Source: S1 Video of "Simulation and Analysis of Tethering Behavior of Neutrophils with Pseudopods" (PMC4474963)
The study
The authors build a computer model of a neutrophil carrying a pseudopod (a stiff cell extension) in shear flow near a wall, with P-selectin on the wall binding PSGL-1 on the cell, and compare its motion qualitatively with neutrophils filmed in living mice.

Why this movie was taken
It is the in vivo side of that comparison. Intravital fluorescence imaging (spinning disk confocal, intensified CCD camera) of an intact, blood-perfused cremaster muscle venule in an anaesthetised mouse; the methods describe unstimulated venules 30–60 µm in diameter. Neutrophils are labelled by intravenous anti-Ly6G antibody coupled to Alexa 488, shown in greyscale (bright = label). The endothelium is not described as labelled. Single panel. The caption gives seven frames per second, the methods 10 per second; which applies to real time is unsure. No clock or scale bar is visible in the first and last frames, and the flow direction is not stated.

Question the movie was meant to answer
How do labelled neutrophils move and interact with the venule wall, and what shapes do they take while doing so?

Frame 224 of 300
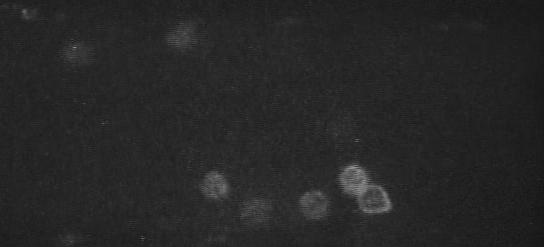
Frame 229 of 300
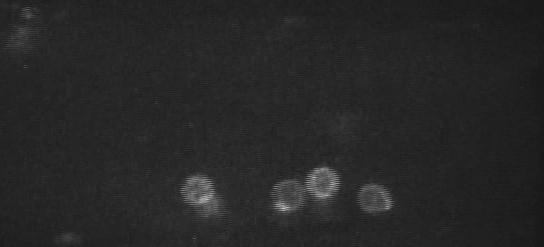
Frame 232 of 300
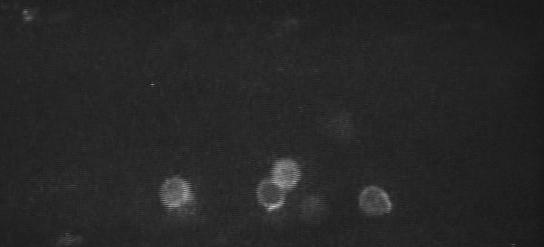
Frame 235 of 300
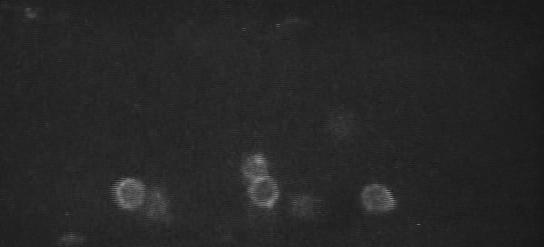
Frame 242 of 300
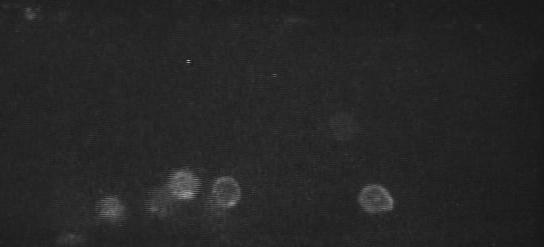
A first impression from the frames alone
A surface nub reports neutrophil rotation in vivo: near-rolling with slip on a side wall, and a brief stall when the nub reaches the rear. Seen: the nub swings from the downstream edge past the near-wall flank to the upstream edge (about 150 degrees) while the body advances under two diameters, with a near-stall around frames 233-235. Geometry: rolling 150 degrees without slip covers about 1.3 diameters, so the cell turns nearly, but not fully, with its travel. The sense of rotation fits the near side wall. Inference: the protrusion carries the load for a moment as it passes through the contact, which is the event a pseudopod model would address. The overlapping neighbour slows at the same time, so the cause of the stall is confounded.

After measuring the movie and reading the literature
A surface bump shows a neutrophil slipping while rolling
In one cell of one movie of a living mouse venule, a bump on a rolling neutrophil shows it turning only about half to three-fifths as far as perfect rolling would need, with one brief halt, while touched by another cell, whose cause cannot be settled.

Neutrophils move along venule walls by making and breaking selectin bonds, but a smooth round cell hides how much it turns. One roller here carries a bright nub that gives the turning away. Everything below rests on one passage, in one cell, in one movie. The decisive tests (blocking the bonds, isolated nub-bearing cells, a marked wall) cannot be run on this file.

What is seen: from frame 225 to 237 the nub runs along the rim from the downstream side, past the wall-facing flank, towards the upstream side. The cell turns about 143 degrees while moving 56 pixels, two diameters, or 0.58 of no-slip rolling. Opposite video fields give 0.48 and 0.62. The sense of turning fits the lower side wall with flow to the left, as the paper's arrow shows. So this cell turns with its travel overall, but clearly slips.

What failed: turning and travel are not shown to be linked frame by frame. The correlation was 0.85 when both came from one fit, but 0.22 and 0.27 (p about 0.2) when they came from different fields. Slip is also not proof of adhesion, since a free sphere by a wall turns by a similar fraction (established knowledge). Adhesion is inferred from the low speed compared with a released cell.

The pause is real: 1.5 pixels over the two frames ending at 235, by fit and by rim position. Whether rotation halts too is uncertain. The first reader's phase is wrong: the nub is about 28 degrees past the wall-facing point, not at the rear, and passed the wall side unslowed.

The cause is untested. Another cell touches or overlaps this one, but it is itself slowest later, at 238-240. Across 15 tracks, deep slowdowns fell in 4 of 43 windows near another cell and 2 of 68 away from one (p=0.16), or 4 of 42 and 0 of 61 with the other window phase (p=0.025). This cell had a close neighbour for 11 frames but was slow in only 3, one of them after the nub had faded. Contact is the likeliest cause, not the sole one. Two other nub- or bulge-bearing cells did not make this half turn.

The source paper describes pseudopods swinging, flipping and slowing cells, shows a similar half-swing in another cell (Fig 10), and models a bound pseudopod passing under the body (Fig 2B). It does not measure rotation in vivo in what I read. Rotation tracking and patchy adhesion are published for HL-60 cells in vitro. What remains new is one in vivo ratio.

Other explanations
1) Cell-cell contact. For: the neighbour's centre is 22-24 px away at f234-235, so they touch or overlap in projection. In 15 tracks with two-step windows, deep slowdowns occurred in 4 of 43 near against 2 of 68 far windows (Fisher one-sided p=0.16), or with the other window phase 4 of 42 near against 0 of 61 far (p=0.025). By cell: 5 cells slowed beside another cell, 2 did not (tracks 21 and 55). So the association is suggestive, not firm; windows within a track are not independent, most contacts involve one parked cell, and some tracks may swap there. Against: the nub cell has a neighbour within 30 px for 11 frames (231-241) but is slow in only 3 of them (234, 235, 240), so contact is not sufficient. 2) Ordinary bond noise. For: track 55, with no visible nub and no detected ring nearby, moves 0.9 px over f224-226, though a blurred cell lies close. 3) Flow pulse: unlikely, the leftmost cell runs on at f233-235. 4) Another feature coming into focus: unlikely for f226-237 (one continuous streak), possible at f225 and after f237. 5) Fit or interlacing error: does not make the stall, but does inflate the turning-travel correlation. 6) Projection: a half turn stays a half turn, so a weak explanation of slip; counting the nub in the radius would raise the ratio towards 0.7.

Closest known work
Nearest opened: PMC5349612 (passages): rotation tracking of HL-60 cells rolling on P-selectin in vitro (30 trajectories), separating rotation from translation, with transient detachment and patchy, angle-dependent dwell. Same idea with repeated turns. PMC4474963 (opened): same movie, pseudopod swinging and slowing described qualitatively, Fig 10 the closest cell. PMC4928115 (passages): rolling mouse neutrophils on P-selectin with load-bearing tethers and microjumps. PMC4968475 (passages): translation and rotation of free spheres near a wall against the Goldman model; the 0.57 limit was not in the passages read. PMC8230032 seen only in search. Left as new: one measured in vivo turning-travel ratio (0.48-0.62) for one neutrophil, in the papers I searched.

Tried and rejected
A first ratio calculation used the wrong column as the angle; its ratios near 0.2 and the red lines in that picture are discarded and redone in a check. The per-step correlation of 0.85 is withdrawn as evidence: it fell to 0.22-0.27 with independent fields. The overlapping-window contact count of a check (7 of 79 near, 3 of 135 far) is replaced by the non-overlapping count in a check, with the neighbour missed by the detector entered by hand. Nub angles before f225 and after f237 are not used; a weaker rim feature in f239-243 is of unsure identity. Rim kymographs of 9 other tracks gave no second clean passage; streaks in tracks 39 and 51 include overlap with other cells. Frames 1-5 look like repeats, away from this event.

